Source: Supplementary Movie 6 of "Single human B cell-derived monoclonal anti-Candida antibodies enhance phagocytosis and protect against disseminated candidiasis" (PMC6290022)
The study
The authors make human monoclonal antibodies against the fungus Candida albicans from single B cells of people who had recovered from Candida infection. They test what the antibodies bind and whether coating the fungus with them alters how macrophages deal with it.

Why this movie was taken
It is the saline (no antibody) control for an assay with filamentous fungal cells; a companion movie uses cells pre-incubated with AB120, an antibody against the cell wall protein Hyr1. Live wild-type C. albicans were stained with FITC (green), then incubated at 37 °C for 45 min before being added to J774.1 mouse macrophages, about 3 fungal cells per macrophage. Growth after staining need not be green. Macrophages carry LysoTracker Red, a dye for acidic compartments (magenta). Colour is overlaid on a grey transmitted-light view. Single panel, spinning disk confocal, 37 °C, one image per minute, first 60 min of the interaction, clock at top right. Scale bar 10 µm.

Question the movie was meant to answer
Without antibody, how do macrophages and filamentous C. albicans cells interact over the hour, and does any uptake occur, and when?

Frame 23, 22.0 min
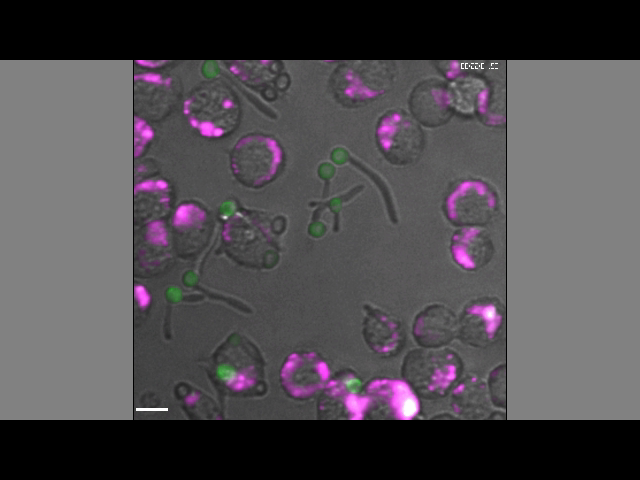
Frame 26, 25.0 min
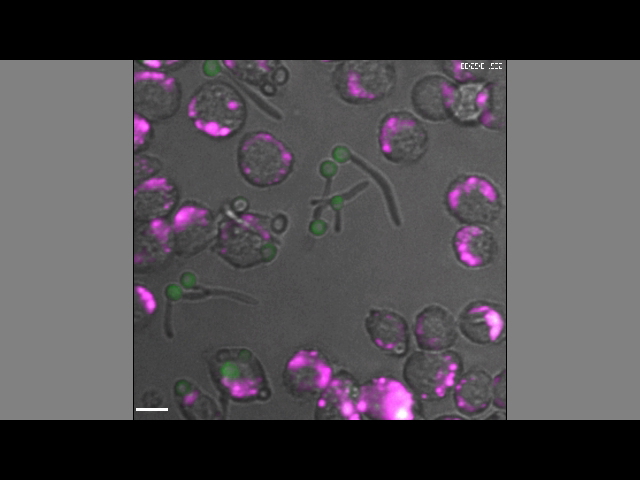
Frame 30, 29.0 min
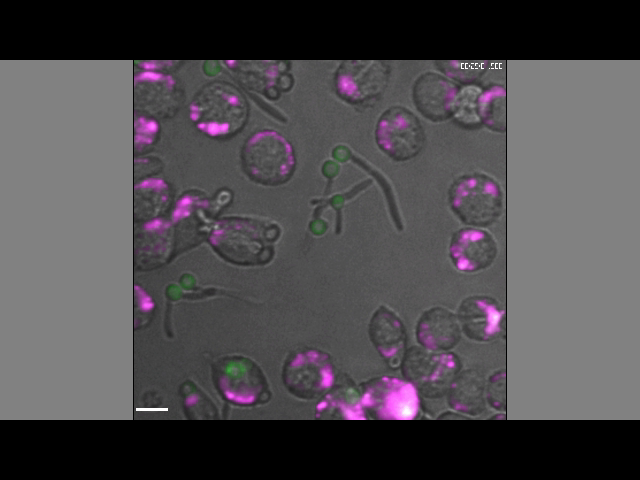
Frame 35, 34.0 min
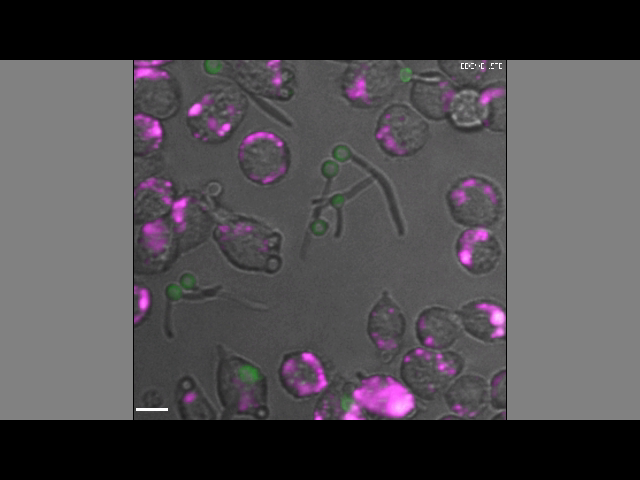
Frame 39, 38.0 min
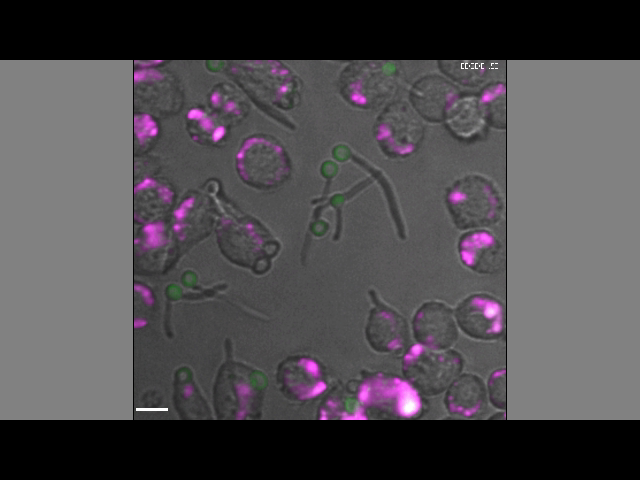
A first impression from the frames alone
Repeated baring and re-covering of one hypha, with intervals that may shorten. A stiff process projects at about 21, 30, 38, 46 to 47, 51 to 53 and 57 min, and tapered membrane rises over it in between. The macrophage shortens at several exposures and elongates when the sleeve re-forms, and the exposed length grows from about 4 to about 7 µm. The gaps run from 8 or 9 min early to 5 or 6 min late, which could fit a load that builds with hyphal length. Inference: growth or stiffness of the rod loads the sleeve until adhesion or cortical tension fails, then actin advances again. One cell with six events cannot establish an oscillator.

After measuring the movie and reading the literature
Macrophage repeatedly covers and loses a fungal filament
In one cell, a macrophage slowly drew a cone of itself over the tip of a swallowed, lengthening fungal filament and lost it again within a minute, six times in about 40 minutes; the cause is untested.

The tests that would settle the cause could not be run: there is no actin, myosin or membrane marker, no inhibitor, no growth-arrested hypha and no z-stack. What follows is a shape description of one cell.

A macrophage takes in a germinated Candida cell during the first 12 minutes. The fungus keeps lengthening until the rod exceeds the cell, with the mother at one pole and the tip at the other. From 21 minutes the tip becomes exposed in sudden steps at 21, 30, 38, 46, 51 and 57 minutes. Each jump takes one frame and adds 2.8 to 5.0 µm of narrow tip. After five of six, a tapered cone climbs back over several minutes; after the sixth the film ends too soon. Exposed length peaks rise from 3.8 to about 11 µm, more than the first reader wrote. Drift, focus and repeated frames do not explain this.

The first reader imagined a sleeve failing on the rod. In the three events where the mother is clearly readable, tip and mother jump the same way by 2 to 4 µm; this joint jump occurs in none of 19 other steps. So the rod moves, not only the membrane edge. Several measurements limit this. The body itself moves up to 1.9 µm, so slip relative to the cell is smaller. The mother once jumped alone. Tip-mother separation varied by up to 2.6 µm off-event, so tilt adds noise. Positions were hand-read, unblinded. The fourth event is only suggestive and the mother is hidden in the last two. Tension, contraction and growth as drivers are inference, and active retraction at a limit of extension would look alike. Thin membrane on the stalk cannot be excluded.

Shortening intervals are not established: p = 0.067, or 0.64 with one minor step counted.

Two other cells in this film and one in the AB120 film show a single exposure. Repeated cycling was found in none of three other movies, and yeast films were only sampled.

The paper scores uptake timing; Fig. 8 and Supplementary Fig. 7 show nothing of this cycle. The nearest opened work shows macrophages extending along a microneedle, backtracking and resuming; Dictyostelium cups do likewise on budded yeast, and persistence with hyphae over 20 µm is known. What is left is six repeats on one live hypha, with joint tip-mother jumps in three. It is a new case of a known kind.

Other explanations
1. Ordinary phagocytic extension to a limit, then active retraction, without growth as load: about 40%, overlaps with the favoured account and cannot be separated from it here. For: extension, backtracking and resumption are known. Against: the mother also jumps.
2. Hypha tilting in z while membrane stays: about 10% as main cause. For: mother changes focus and colour near frame 28; separation varies up to 2.6 µm off-event. Against: body outline changes from lemon to round; separation changes only 0.5-1.4 µm at three events while exposure rises 2.9-3.4 µm.
3. Neighbour macrophage pulling or pushing: about 15% for events 4-6. For: the mother lies against neighbours from about 41 min. Against: events 1-3 precede this, though the neighbours are already near or touching by events 2-3.
4. Stage, focus or frame fault: below 2%.
5. Thin membrane still wraps the stalk: not excluded; it would change 'bare', not the shape cycle.
6. Oscillator with shortening period: about 5%; p 0.067, gone with one extra step.
Percentages overlap and do not sum to 100.

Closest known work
Nearest opened: PMC13117700 (passages). Macrophage membrane extends far along an opsonised microneedle, then backtracks, and extension can resume. Same: extend, retract, extend on a rod. Differs: held needle, opsonised, not growing, no six-cycle sawtooth in passages read.
PMC3022777 (passages): Dictyostelium cups on budded yeast extend, retract to the neck and extend again; myosin-II on retracting cups. Different phagocyte and short target.
PMC3305454 (passages): macrophages engulf C. albicans hyphae over 20 µm slowly and persist in attempts. Same kind of assay; no repeated cycle in passages read.
PMC5897098 (passages): actin cuffs on frustrated hyphal phagosomes, stable at least 90 min. Contrasts.
PMC8053999 (passages): actin-myosin folding of hyphae; different outcome.
PMC10581180: abstract only.
Left as new: six repeats on one live hypha, and tip-mother joint jumps at three of them.

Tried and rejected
Two fill-based segmentations failed in the cell interior; a check replaced them, with isolated misreads mainly in its 7 µm curve. Automatic mother tracking missed the mother in several frames (for example 24, 29, 34-36) and was replaced by hand reading, not blinded. Hand position of the mother at frame 46 in a check was off and is withdrawn. Shortening interval not established. Repeated cycling sought elsewhere: none found. Ten literature searches: related behaviour, no exact match.

